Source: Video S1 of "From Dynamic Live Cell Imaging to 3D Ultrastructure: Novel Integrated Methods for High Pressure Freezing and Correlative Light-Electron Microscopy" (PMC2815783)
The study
The authors develop a way to film living cultured cells, freeze them under high pressure, and find the same cells again in the electron microscope. Cells grow on aclar plastic film carrying a reference grid cut beforehand with a laser.

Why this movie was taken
It is part of the description of the culture substrate and its use for long recordings before electron microscopy. COS-1 cells expressing GFP-tagged myotubularin (MTM1, a phosphoinositide phosphatase) are on patterned aclar coated with collagen. No osmotic treatment is mentioned for this movie. Left panel: GFP fluorescence (grey scale), showing the tagged protein in expressing cells. Right panel: bright field of the same field, with all cells and the laser-cut grid marks (dark or bright lines). Time-lapse recordings were made on an inverted epifluorescence microscope at 37°C and 5% CO2. The printed clock runs from 0.00 to 7.50 h; 31 frames suggest about 15 min per frame (inferred, not stated). Scale bars 20 µm.

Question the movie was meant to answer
How do the cells behave on the patterned, collagen-coated film over several hours?

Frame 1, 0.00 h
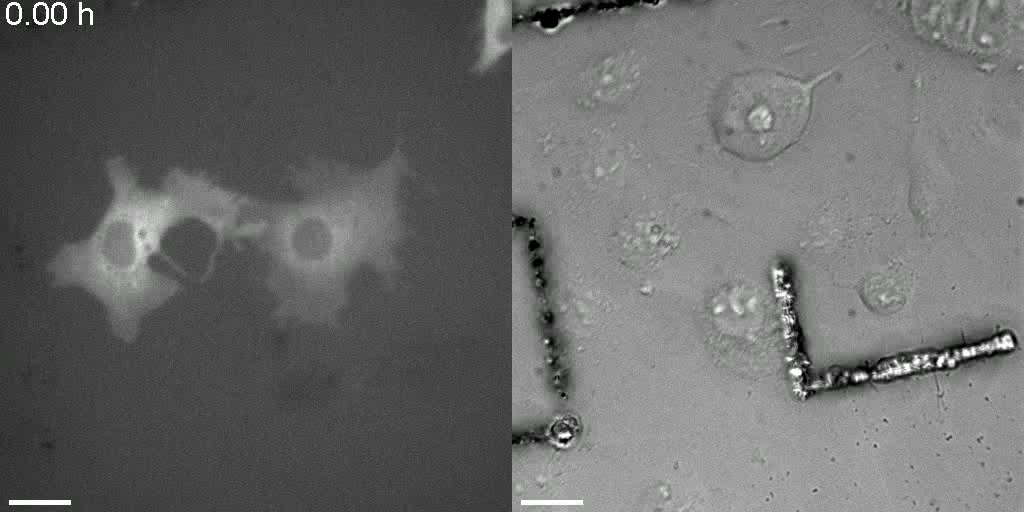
COS-1 cells, a fibroblast-like line from monkey kidney, crawl by pushing out actin-driven lamellae, gripping collagen through integrins and pulling in their rear. Some of these cells make GFP-tagged myotubularin, which in other work removes the 3-phosphate from PI3P and PI(3,5)P2, lipids that direct endosomal traffic; its loss in people causes X-linked myotubular myopathy. The film tests whether cells stay attached, motile and healthy for hours on laser-marked aclar, so that one followed live can be found again in the electron microscope.

At the start the cells are already attached and mostly well spread. Two expressing neighbours lie side by side, with a third at the field edge. Their GFP-MTM1 is diffuse through the cytoplasm and weaker over the oval nuclei, as expected of a largely cytosolic enzyme; the brighter cell probably expresses more or is thicker. That cell extends several broad arms, and its cytoplasm partly encircles a gap about 18 µm wide, closed off by thin strands. Because the gap is as dark as cell-free background, it is more likely an opening in the lamella than a vacuole, though one frame cannot settle this. Unlabelled neighbours include a rounder cell trailing a thin process, probably a retraction tail, and another spread against a grid mark.

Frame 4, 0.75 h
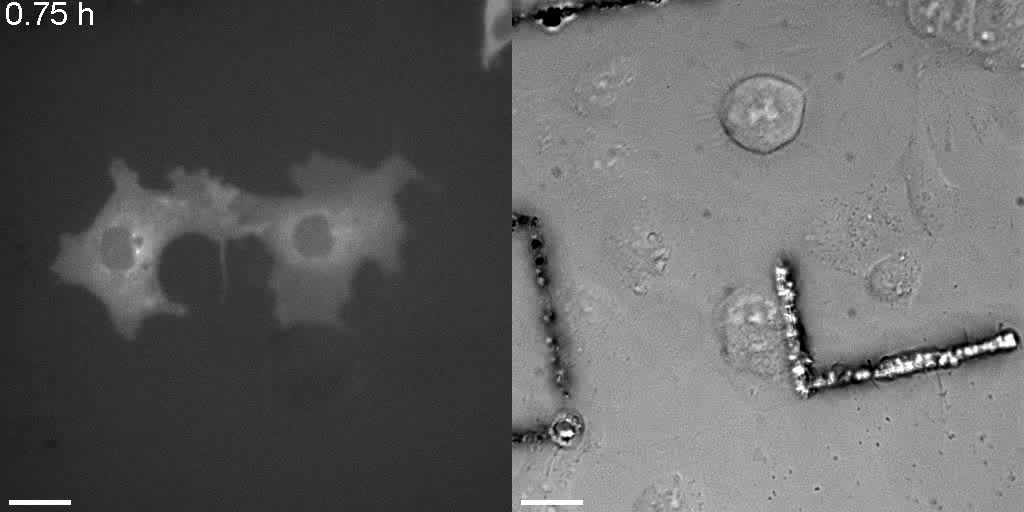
The brighter expressing cell is losing the thin cytoplasmic bridge that closed off its gap, which settles the earlier doubt: the gap was a hole in the lamella, not a vacuole. The inner strand first shifts outward to the rim; by 0.50 h the rim is down to one strand that barely reaches the arm, and by 0.75 h the gap is open to the outside. A smooth concave edge remains, with one strand straight as a retraction fibre. Actomyosin tension pulling between collagen adhesions would give these shapes, though neither actin nor adhesions are labelled. The two expressing cells keep their arms anchored and stay in contact. GFP-MTM1 remains cytoplasmic, with small bright spots beside unlabelled, vacuole-like bodies near the nucleus; whether these are endosomes is unknown.

The unlabelled rounder cell lets go of its tail between 0.25 and 0.75 h. The tail's far end stays behind on the film while the cell becomes more compact, with a sharp edge and fine peripheral fibres. It could be rounding for mitosis or simply retracting; chromosomes are not resolved here. The cell beside the grid mark meanwhile shifts its contents several micrometres toward and along the mark.

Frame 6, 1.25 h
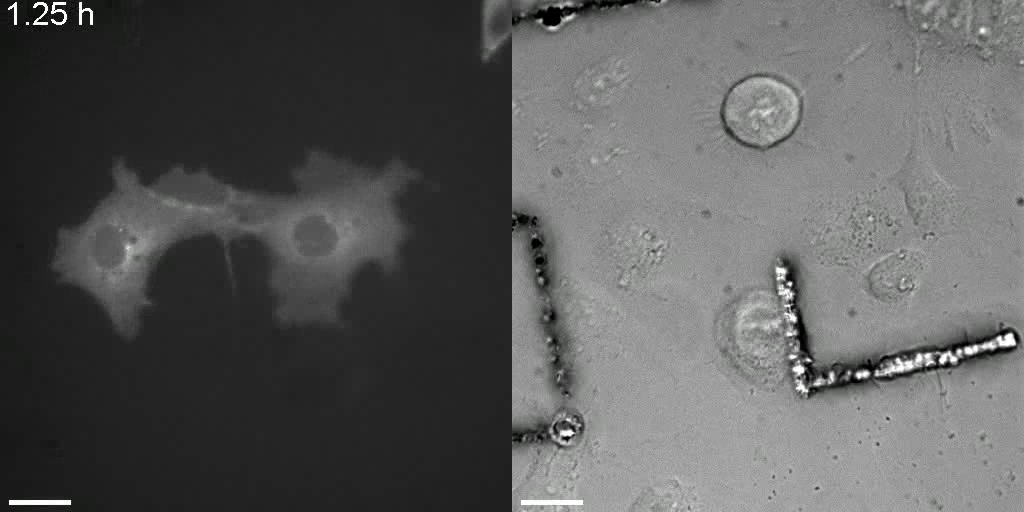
The brighter expressing cell is rebuilding its outline after its ring parted. The broken end of its inner arm draws in, leaving a thin fibre by 1.00 h and a small nub by 1.25 h, while the free edge between its anchored arms becomes a wider, smoother arc, as contractile edges do under tension between adhesions. On the opposite edge of the bridge between the two expressing cells, a ruffled patch flattens into a thin, evenly dim lamella. A bright line of GFP-MTM1 sharpens along its base. In other cells MTM1 can gather at Rac1-induced ruffles, but a thicker cytoplasmic fold or cell overlap would also brighten a diffuse protein.

The unlabelled rounder cell becomes nearly circular and more sharply outlined, with fine fibres still radiating from it. This strengthens the case for mitotic rounding, without proving it. The cell beside the grid mark smooths its rim into an arc while its inner bodies slide another 2–3 µm along the mark. It is therefore probably creeping along the laser-cut edge, with no measurable spreading away from it.

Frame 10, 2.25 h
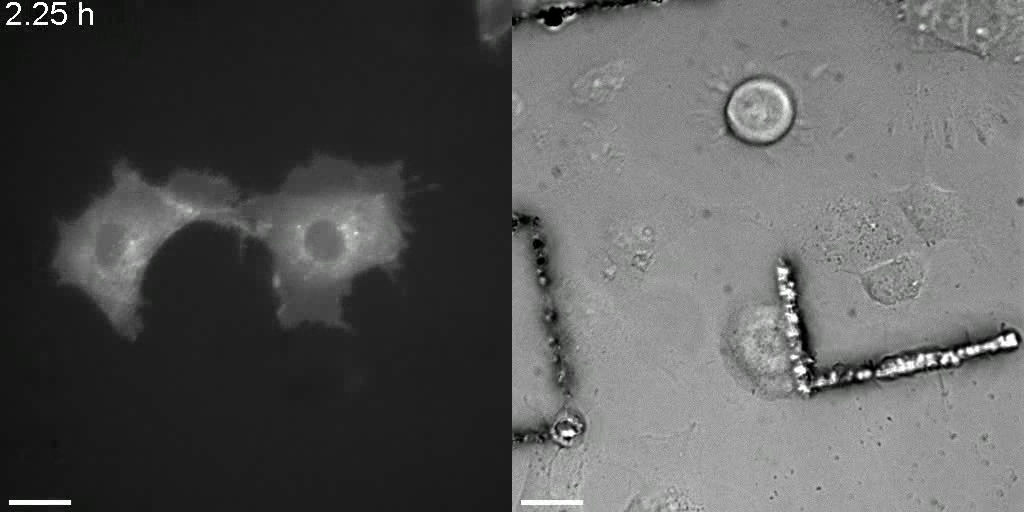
The two expressing cells are starting to pull away from each other. Small gaps open along their contact from 1.75 h, and by 2.25 h the joining cytoplasm is thin and frayed, with spiky lamella edges beside it. Both cell bodies keep their positions while the concave edge of the cell that lost its ring draws back about 4 µm, so contraction against collagen-anchored arms probably strains the shared contact. GFP-MTM1 thickens into a short band at the lamella's base while the flat lamella stays dim, which favours a fold or thicker cytoplasm over ruffle recruitment. From 1.75 h the neighbour shows more GFP-MTM1 spots around its nucleus, possibly endosomes; the general brightening of both cells is unreliable because the display appears rescaled to the brightest spot. The third expressing cell draws its margin back toward the field edge.

The round unlabelled cell shrinks from about 26 to 23 µm and becomes more refractile, with pale knobs forming on some of its fibres. Mitosis remains possible, but nearly two hours of rounding without a furrow is long, so arrest or detachment must be considered. The cell on the grid mark moves about 4 µm farther along it. Next to the neighbour, an unlabelled cell withdraws a tail some 25 µm long.

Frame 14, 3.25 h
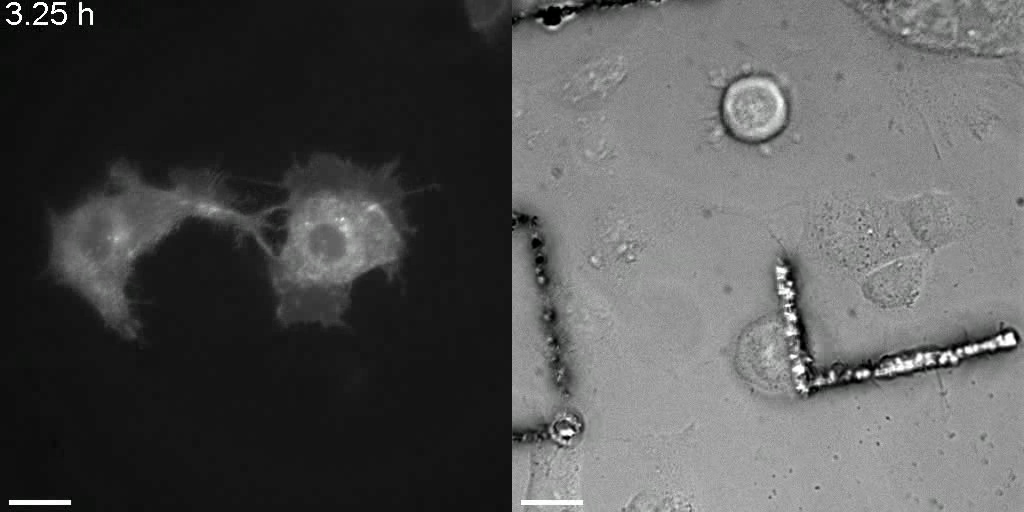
The two expressing cells nearly complete the separation that began at their shared contact. Their sheet-like bridge tears into holes, and by 3.25 h it survives as a tapered arm that forks into a few taut strands. The strands straighten as the gap widens while both nuclei stay nearly in place, so contraction of the arm, not migration, probably parts the cells. One strand ends where the neighbour's edge meets the tip of a laser mark, so it may be held by the cell, the mark or both.

That neighbour draws its thick, granular cytoplasm into a compact mass around the nucleus, while its dim, flat lamellae stay anchored. Its GFP-MTM1 spots stand out more, but the background also darkens, so recruitment is unproven.

The round cell has still not divided, and more of its fibres now end in knobs, either blebs or beading retraction fibres; arrest or death becomes more plausible. The cell on the grid mark draws its near edge about 4 µm toward the mark as its body continues along it. The large cell at the field edge advances about 3–4 µm along part of its front.

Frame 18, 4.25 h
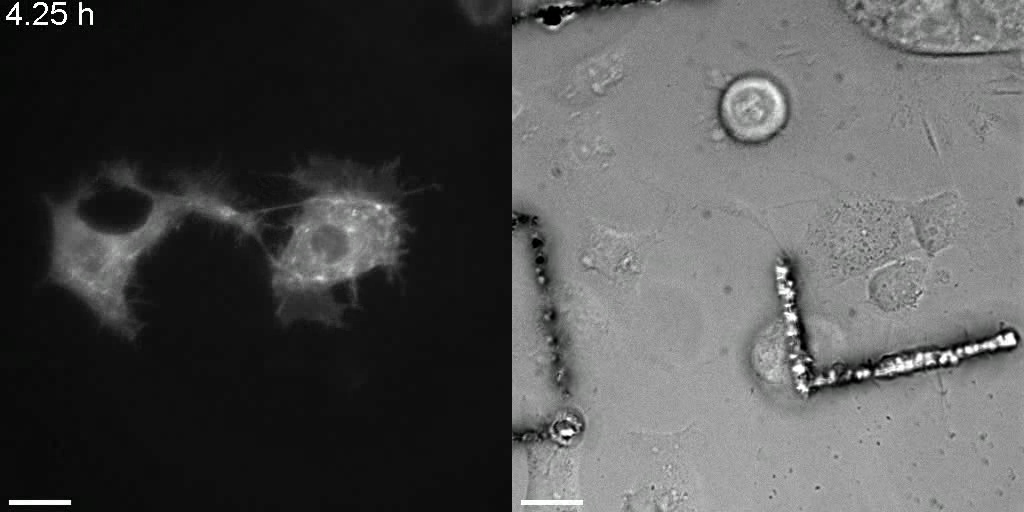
The arm-bearing expressing cell opens a new hole through its own cytoplasm. A small thin patch near its outer edge, visible from 3.50 h, changes little until 4.00 h; within the next 15 min an oval opening about 24 by 16 µm appears there, and the nucleus is displaced roughly 8 µm. The opening is as dark as cell-free background, which favours a through-hole over a vacuole. Its smooth rim suggests that tension widened a thinned sheet. Toxin-treated endothelial cells open comparable tunnels when membrane tension exceeds the line tension of the rim, but they do so as actomyosin relaxes and the cell spreads (PMC5490010), so strong contraction is only one possible cause here. The first ring may have formed similarly, though that was not filmed.

The taut strands still hold the neighbour. Its GFP-MTM1 spots persist around the nucleus and along the border with its lower lamella, which perforates and frays.

The cell on the grid mark draws its near edge in another 4 µm while a smooth rim appears on the far side. Together they make one rounded outline about 30 µm across, so the cell has probably rounded up astride the groove, which is then no absolute barrier. The round cell stays refractile, with fewer knobs and no furrow.

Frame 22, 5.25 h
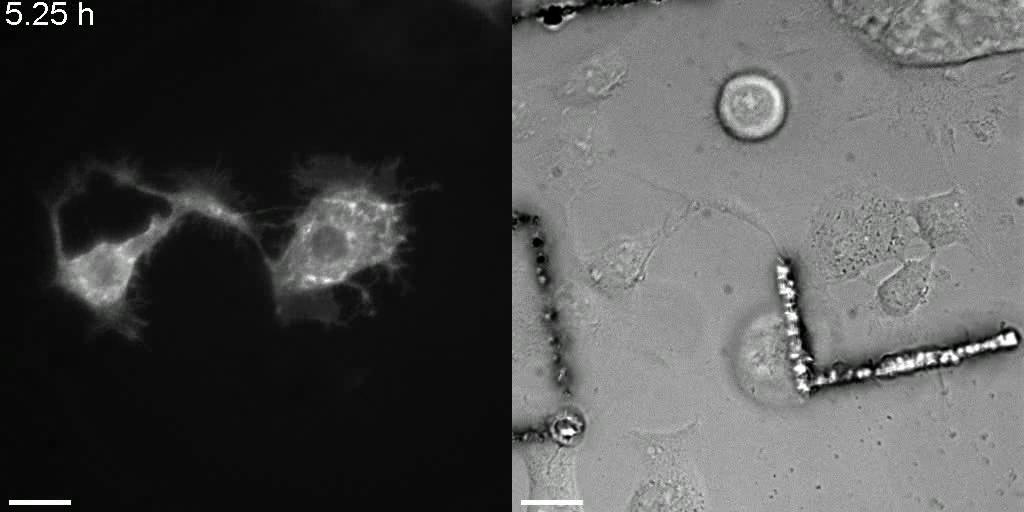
The arm-bearing expressing cell is collapsing its sheet into a frame of thin struts. Its new hole grows from about 24 by 16 µm to roughly 36 by 26 µm, mostly by 4.75 h, when a scalloped inner edge is retreating toward the nucleus. A tense sheet recoiling until its remaining adhesions carry the load would slow this way. The cell body compacts and shifts several micrometres, so its brighter GFP-MTM1 probably reflects thicker cytoplasm. The hole does not close, but its outer strip holds.

The upper strands to the neighbour slacken and turn wavy by 4.75 h, while the lower one stays as a smooth arc ending near the laser mark. The neighbour's border spots of GFP-MTM1 persist, and a smooth-rimmed clear window opens between it and two unlabelled cells beside it.

The large cell at the field edge now advances steadily, its front moving about 4 µm in the hour. The outline of the cell on the grid mark becomes broader and more diffuse on both sides of the groove, as a rounded body leaving the focal plane would, so the widening need not be spreading. The round cell loses its knobs yet stays refractile and undivided, without the fragmentation expected of late apoptosis.

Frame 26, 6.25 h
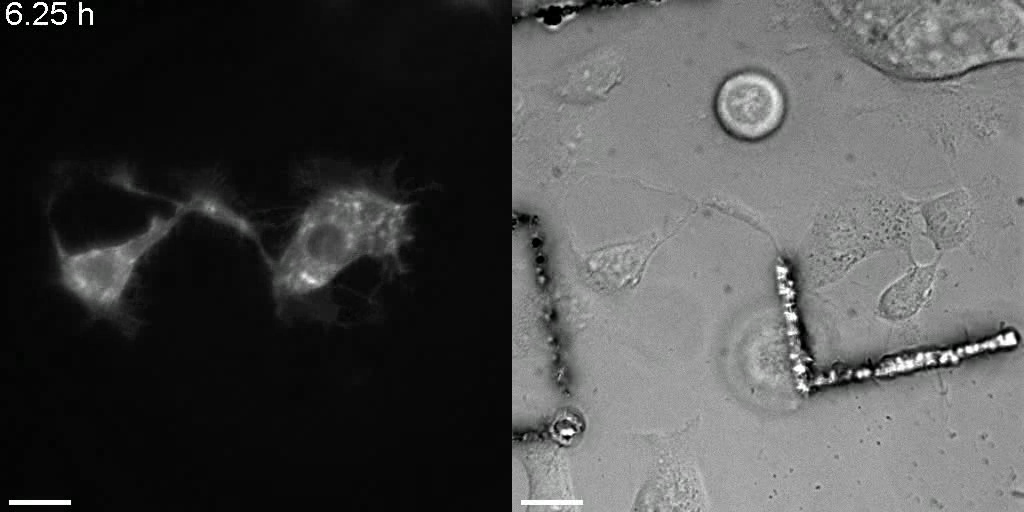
The arm-bearing expressing cell is thinning the strip that framed its hole. From 5.50 h the strip's far corner dims and narrows, and by 6.25 h one arm ends in a small bright tip and the other in a faint strand. Weak GFP-MTM1 signal above the level of the hole still marks the corner, and bright field shows a fine line there, so the link is attenuated without clearly breaking. The hole did not reseal. The cell body settles into a smoother wedge.

The neighbour pulls its lower margin into a smooth arc as a gap widens beside an adjoining unlabelled cell. Its GFP-MTM1 spots at that margin gather into one patch by 5.75 h. The patch rises from about 2.3 to 2.9 times the cell's typical displayed brightness, so it gains relative to the rest of the cell, whatever the display scaling or bleaching. That favours local accumulation, perhaps on clustered endosomes, but folded cytoplasm remains possible.

The third expressing cell has almost withdrawn from the field, its margin about 15 µm back from where it began, while the front of the large unlabelled cell advances another 4 µm. The round cell remains undivided. The grid cell keeps diffuse, nested outlines on both sides of the mark, so its true shape cannot be judged.

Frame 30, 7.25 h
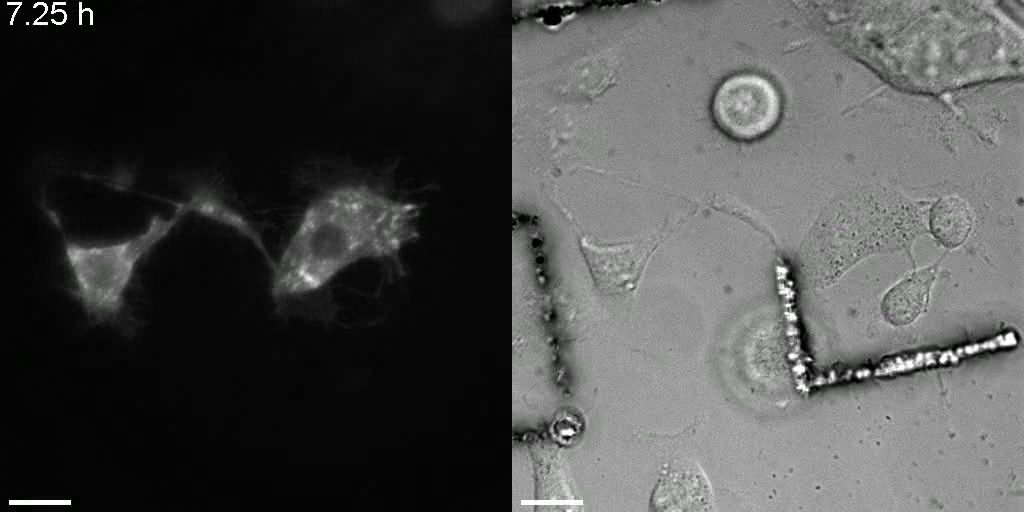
The arm-bearing expressing cell is settling onto its few remaining anchors. By 6.75 h its body is a wedge with a nearly straight edge facing the hole, and its side arm narrows into a taut strand. The other arm also thins, and by 7.25 h both fluorescence and bright field show a fine line running on toward the far corner, so the outer strip persists as a thread. A small swelling of GFP-MTM1 lies about 5 µm farther out along it at 7.25 h than at 6.75 h, probably cytoplasm beading on a stretched fibre.

Beside the expressing neighbour, an unlabelled cell rounds to about 14 µm, mostly by 6.75–7.00 h, yet stays joined to a teardrop-shaped cell by thin strands. The two have been separate cells since the start of the film, so they are not daughters of a division here; the rounding cell may be retracting or entering mitosis. The neighbour keeps its GFP-MTM1 patch, supporting a stable accumulation or fold.

The large cell's front advances another 4–5 µm, so motility continues on the film. It is now joined by a stalk to forked streaks that have lain nearly still on the film ahead of it since the first hour, probably old adhesions or residue rather than a new protrusion. Another unlabelled cell compacts its body behind a thin front that stays put. The original round cell remains undivided.

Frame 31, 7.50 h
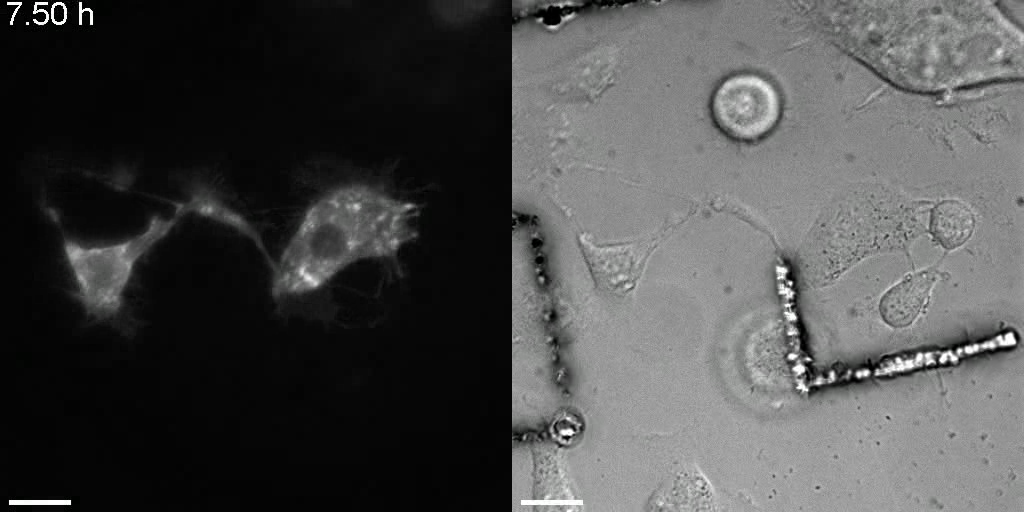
The large unlabelled cell loses the thick stalk that joined it to the forked streaks ahead of its edge. By 7.50 h only a short nub remains on the smooth margin, while the faint prongs stay nearly in place on the film. The stalk probably thinned or snapped under tension, although a connection too thin to see could persist. Because the prongs were on the film before the cell's edge came near, the stalk was more likely an old attachment than a leading protrusion.

The teardrop-shaped cell broadens its narrow end into a blunt, irregular front, yet its strands to the rounded cell still hold. The rounded cell neither respreads nor divides.

The expressing cells barely change: the wedge keeps its anchors, and its neighbour keeps the GFP-MTM1 patch. The original round cell ends the film undivided, making a normal mitosis unlikely, though arrest and death remain unresolved. Most cells in view thus stay attached for 7.5 h. The expressing pair remodels more than it migrates, while the large unlabelled cell has carried its front some 12 µm forward since 4.25 h.

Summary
COS-1 cells hold their shape by balancing actomyosin contraction against integrin grips on collagen. Here that balance shifts toward retraction in the two cells expressing GFP-MTM1, a phosphatase known from other work to act on endosomal phosphoinositides. The ring of one cell parts by 0.75 h. Its shared contact with the neighbour frays from 1.75 h and is reduced to strands by 3.25 h. Between 4.00 and 4.25 h the same cell opens a second hole, which widens until thin arms frame it and the body becomes a wedge (6.25–7.50 h); its outer strip thins to a thread. Its nucleus moves only about 12 µm overall. The neighbour compacts its thick cytoplasm while dim lamellae and fibres remain on the film. Its GFP-MTM1, diffuse at first, becomes spotted, with a marginal patch from 5.75 h. A third expressing cell draws back about 15 µm toward the field edge by 6.25 h. One unlabelled cell rounds up by 1.25 h and never divides. A large unlabelled cell advances from the field edge, and another creeps along its laser mark and then rounds up, probably astride it. Contractile tension is inferred, since neither actin nor adhesions are labelled.

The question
The movie answers this partly. Most cells stay attached and remodel actively for 7.5 h, so the film supports long recording, and the grid stays readable beside the cells (0.00 and 7.50 h). Movement is modest: the large cell's front advances about 3 µm between 1.25 and 4.25 h and about 12 µm from then to 7.50 h, and the cell at the laser mark moves some 10 µm along it by 2.25 h, while the expressing cells mainly retract (4.25, 6.25 h). That cell later shows an outline on both sides of the mark but goes out of focus and does not move off, so whether the groove hinders crossing is not answered. Health is less certain: one cell stays round from 1.25 h, another rounds late, and no division is seen. With one field and no glass, uncoated or unilluminated control, effects of film, collagen, expression and light cannot be separated.

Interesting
The expressing cell opens a hole through its sheet within 15 min (4.25 h), and it never reseals. Tension exceeding what the rim and adhesions can hold is likely, the cause uncertain: in endothelial cells such tunnels open when toxins relax actomyosin (PMC5490010), so excess contraction should not be assumed. Excess MTM1 could also disturb integrin recycling, which in other cells depends on the PI3P-making kinase VPS34 and on PIKfyve (PMC8816382). Compare catalytically dead MTM1 and GFP alone, label actin and paxillin, and inhibit myosin with a light-stable blebbistatin.

The neighbour's GFP-MTM1 collects in a patch at its retracting margin (6.25, 7.50 h) and gains relative to the rest of the cell. It could be clustered endosomes or merely folded cytoplasm; I have low confidence in either. Co-express a cytosolic red protein for ratio imaging, add a PI3P probe, then examine the same spot by electron microscopy, as the method intends.

The first rounded cell stays refractile and undivided for over six hours. Normal mitosis is unlikely; mitotic arrest, detachment or slow death, perhaps from light, all remain possible. Image histone-RFP and a caspase reporter, vary the light dose, and compare with glass.

